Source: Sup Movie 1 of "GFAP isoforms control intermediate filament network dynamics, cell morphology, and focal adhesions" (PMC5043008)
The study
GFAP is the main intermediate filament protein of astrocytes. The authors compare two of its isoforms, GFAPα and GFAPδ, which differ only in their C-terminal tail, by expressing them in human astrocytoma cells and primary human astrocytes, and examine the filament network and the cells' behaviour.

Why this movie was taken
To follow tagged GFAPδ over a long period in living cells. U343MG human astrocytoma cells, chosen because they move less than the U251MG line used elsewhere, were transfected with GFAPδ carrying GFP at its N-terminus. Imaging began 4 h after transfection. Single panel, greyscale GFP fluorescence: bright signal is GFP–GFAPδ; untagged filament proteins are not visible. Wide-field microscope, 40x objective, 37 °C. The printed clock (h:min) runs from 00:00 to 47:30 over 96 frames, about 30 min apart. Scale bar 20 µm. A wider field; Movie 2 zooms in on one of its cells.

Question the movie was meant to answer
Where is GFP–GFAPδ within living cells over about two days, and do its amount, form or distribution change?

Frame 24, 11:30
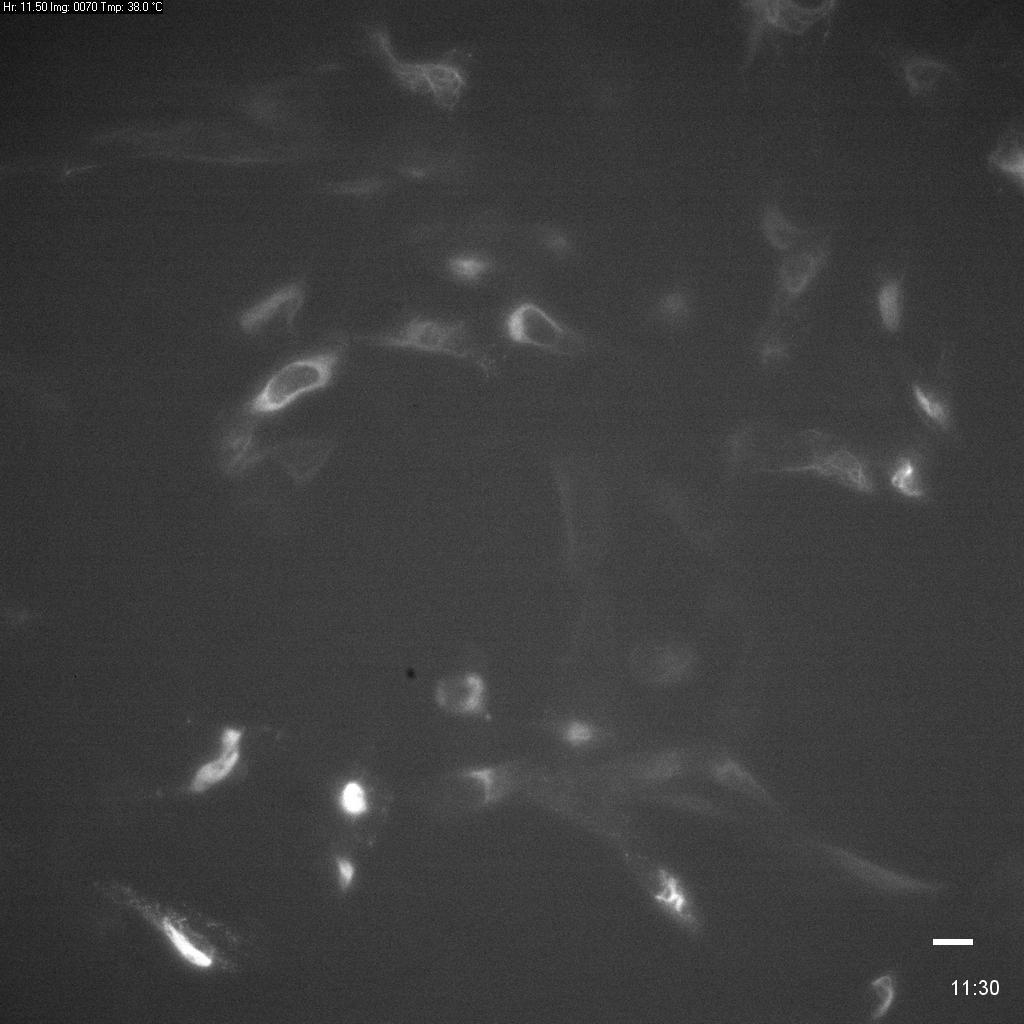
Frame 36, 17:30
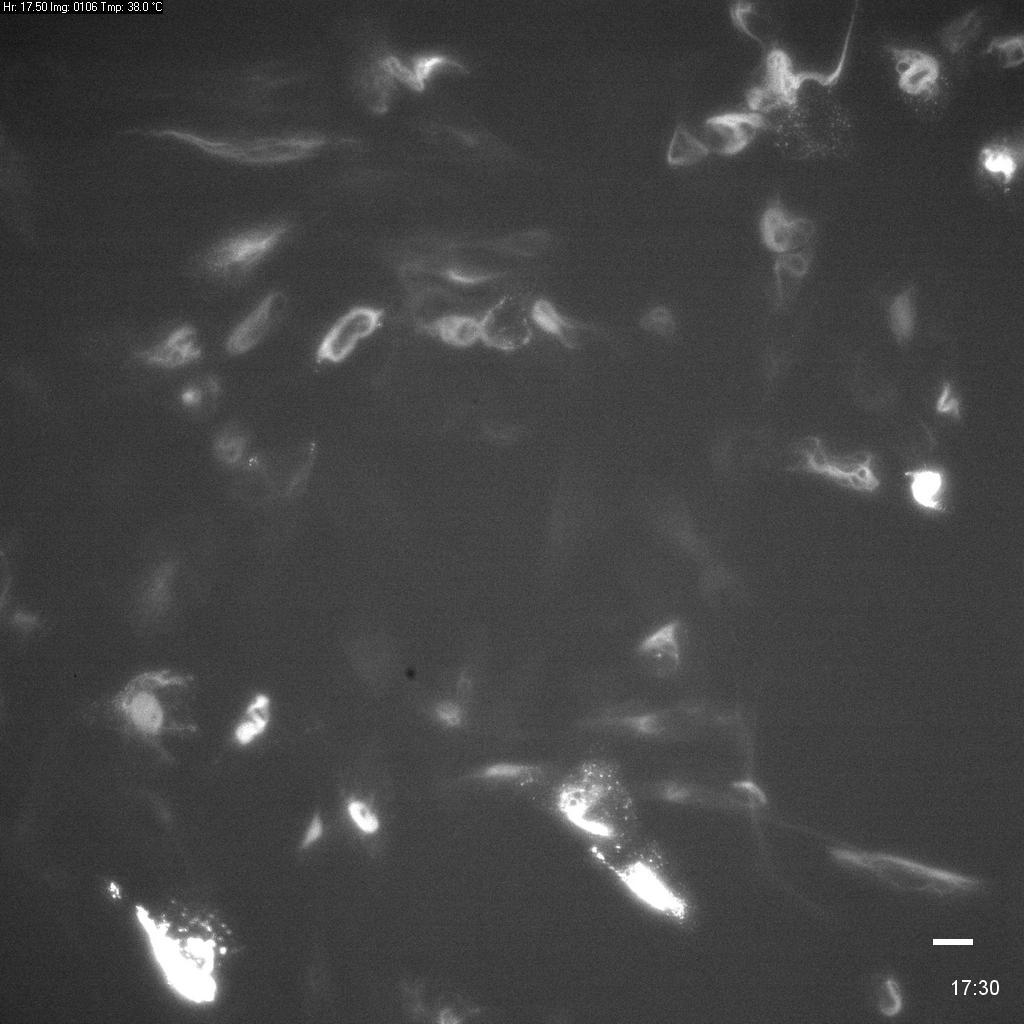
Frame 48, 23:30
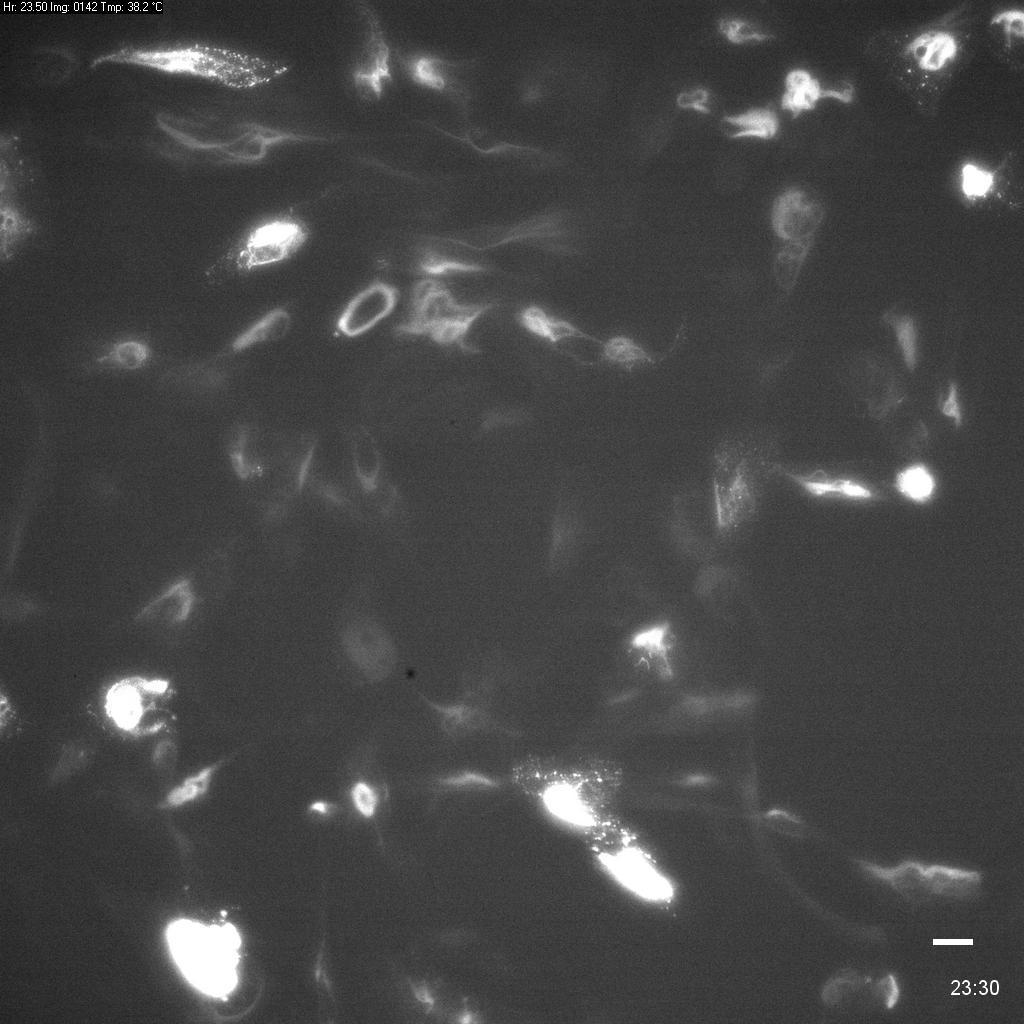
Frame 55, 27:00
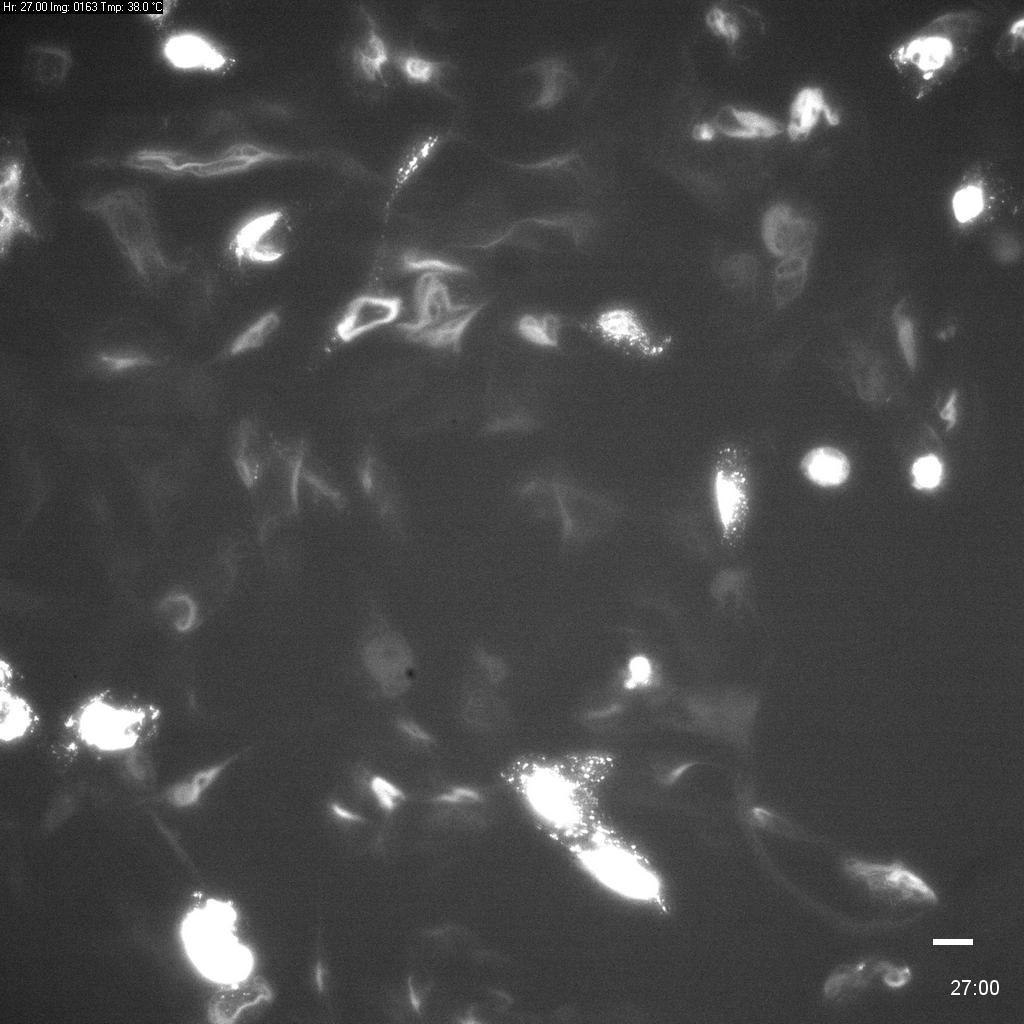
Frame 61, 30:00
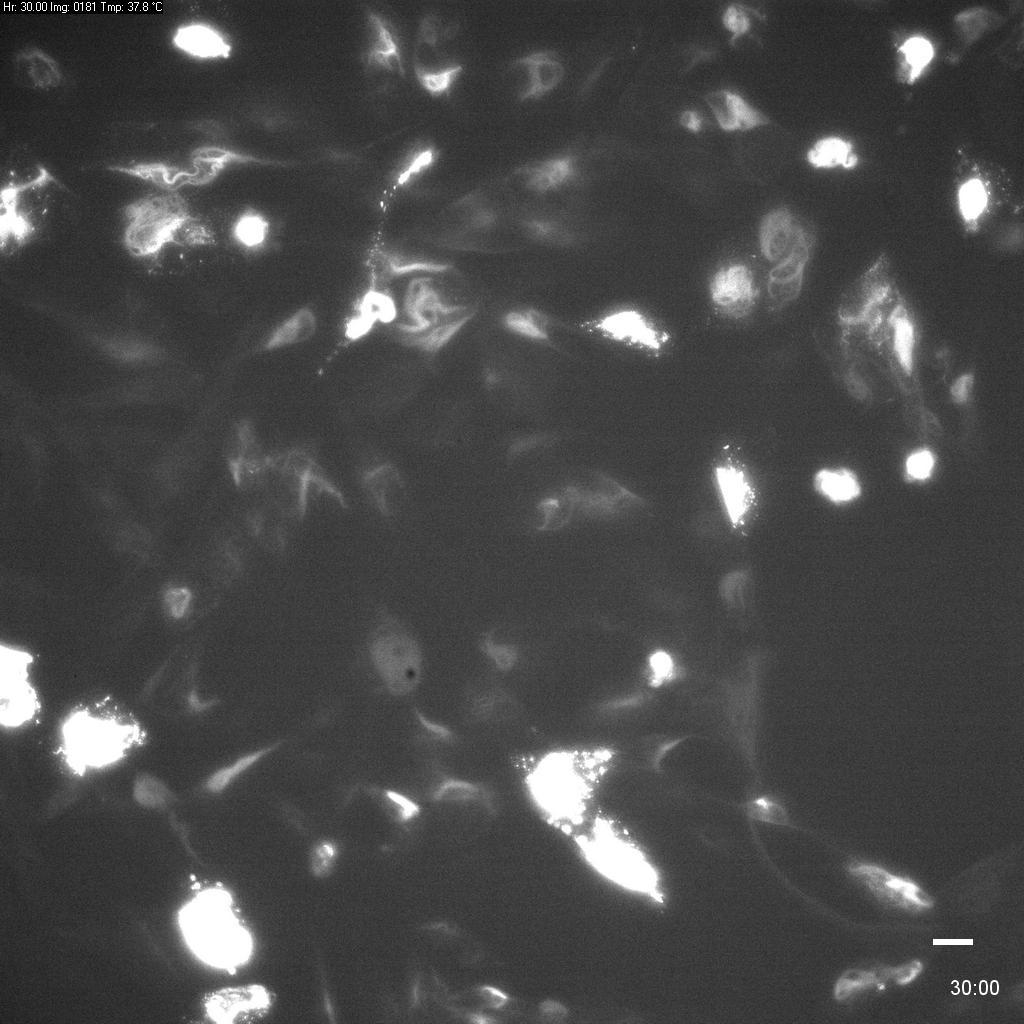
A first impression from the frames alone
Cages stable for about 30 h collapse abruptly, each within about one to two frame intervals. Frames: the two cages are visible from about 11:30 and keep recognisable open loops until 42:30. The lower one becomes a bright knob by 43:00. The upper one is still open at 45:00 and is a compact body by 46:00. Neither was saturated beforehand. Inference: the network behaves like a switch, with a long stable state and then rapid failure. Slow titration of assembly partners alone would predict gradual thickening. A triggering event such as phosphorylation, caspase cleavage, loss of adhesion or contraction could tip it.

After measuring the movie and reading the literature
Open filament cages crumple within half an hour
Two neighbouring tumour cells kept open cages of a tagged filament protein for about 30 hours and then each cage shrank to a compact bright lump within half an hour; whether the whole cell rounded up or only its filaments collapsed cannot be told from this movie.

What cannot be settled comes first. The question is whether the filament network fails by itself or is folded up by a cell that rounds. That needs the cell edge, which this GFP-only movie does not show for these cells; the paper prints phase images at only four times.

The fast step is real in 2 of 2 cages. The lower is open at 42:30 and a knob at 43:00; the upper is open at 45:30 and compact at 46:00. The clock runs evenly and the field does not jump. In the lower, area falls from about 294 to 128 square micrometres with fluorescence at least 75-83% retained, a lower bound because the knob saturates. The upper could not be separated from its bright neighbour.

'Stable for 30 h' is half right. Loops persist, but both cages remodel and brighten. A contrast measure less sensitive to halo shows the lower on a plateau for about its last 5 h, while the upper rises over its last 10 h. The plateau favours the first reader and corrects my earlier draft.

Elsewhere in the field I count, by eye, 6 more abrupt compactions and about 15 cells or masses that fill gradually. Three of the 6 filled gradually first. Abrupt failure is thus neither unique to the pair nor the rule.

In 3 of 8 abrupt events the cell body itself is visibly round, with blebs or a dim body about 19-20 micrometres wide. In the pair itself, 0 of 2 show this. The lower knob is about 12 micrometres wide, the same order as GFP balls in still-spread fixed cells in Sup Figs 4 and 5; Fig. 2 and Sup Fig. 2 show actin and microtubules surviving collapse. I therefore lower whole-cell rounding to about 50% and give collapse in an attached cell about 35%. A molecular switch, caspase cleavage and cell death are all untested.

The source reports collapse with rising expression, and rounder GFAPdelta cells, but I found no single-cell timing. Okadaic acid gives rounding with GFAP collapse in fixed U343MG cells (PMC3833455). What is new is modest: under 30 min per cage, in two cells of one recording without a control. The authors' 10-min phase series would decide which moves first.

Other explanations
(1) Rapid network collapse inside a still-attached cell, the first reader's switch: about 35%. For: open loops to knob in one interval in 2 of 2, the lower after a roughly 5 h contrast plateau; fixed spread cells with compact balls, actin and microtubules intact in Fig. 2 and Sup Fig. 2. Against: 3 of 8 abrupt events visibly involve a round body; about 15 cells fill gradually, so it is not a general rule; the adjacent mass is saturated from about frame 65 yet stays spread for hours, so no common brightness threshold. A 'switch' (threshold, phosphorylation) is untested. (2) Caspase cleavage: could underlie either; untested, given no separate share. (3) Pulling by the adjacent mass, which reshapes at both times: about 8%; engulfment is disfavoured as the lower knob is separate by frames 90-91. (4) Mitotic rounding: about 4%; no division in 4.5 h for the lower, but only 1.5 h for the upper. (5) Splice, focus or display artefact: about 3%.

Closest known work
Nearest, opened: PMC5043008 (source): same movie, expression-driven collapse and rounder GFAPdelta cells; does not time single cells. Opened in passages: PMC3833455: same-named U343MG line; 4 h okadaic acid gives rounding, cytosolic shrinkage, caspase-3 activation, GFAP cleavage and network collapse; fixed, drug-induced, not GFAPdelta; its caspase fragments did not significantly induce death. Not opened (abstracts only): PMC10778383 (vimentin and blebbing), PMC6590062 (vimentin knots and rings in cells starting to adhere). Left as new: only the timing, under 30 min per cage in 2 of 2, and abrupt beside gradual cells in one field. Ten searches (19-21, 23, 24, 30-32) found no live timing of GFAP collapse, but cover open-access abstracts only.

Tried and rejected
Splice, drift, timing fault. Need for a GFP burst: not needed for the lower, untested for the upper. Common brightness threshold: bright neighbours stay spread. Engulfment. The bright-core pair at frame 83 as daughters: traces to two cells. My own claim of steady brightening to the event: withdrawn for the lower after a check. Size as a test of rounding: fails to discriminate. The automatic detector missed the lower event and caught the upper only as a fragment, so it gives no rate. Temperature stamps 37.8-38.4 C, no relation pursued.

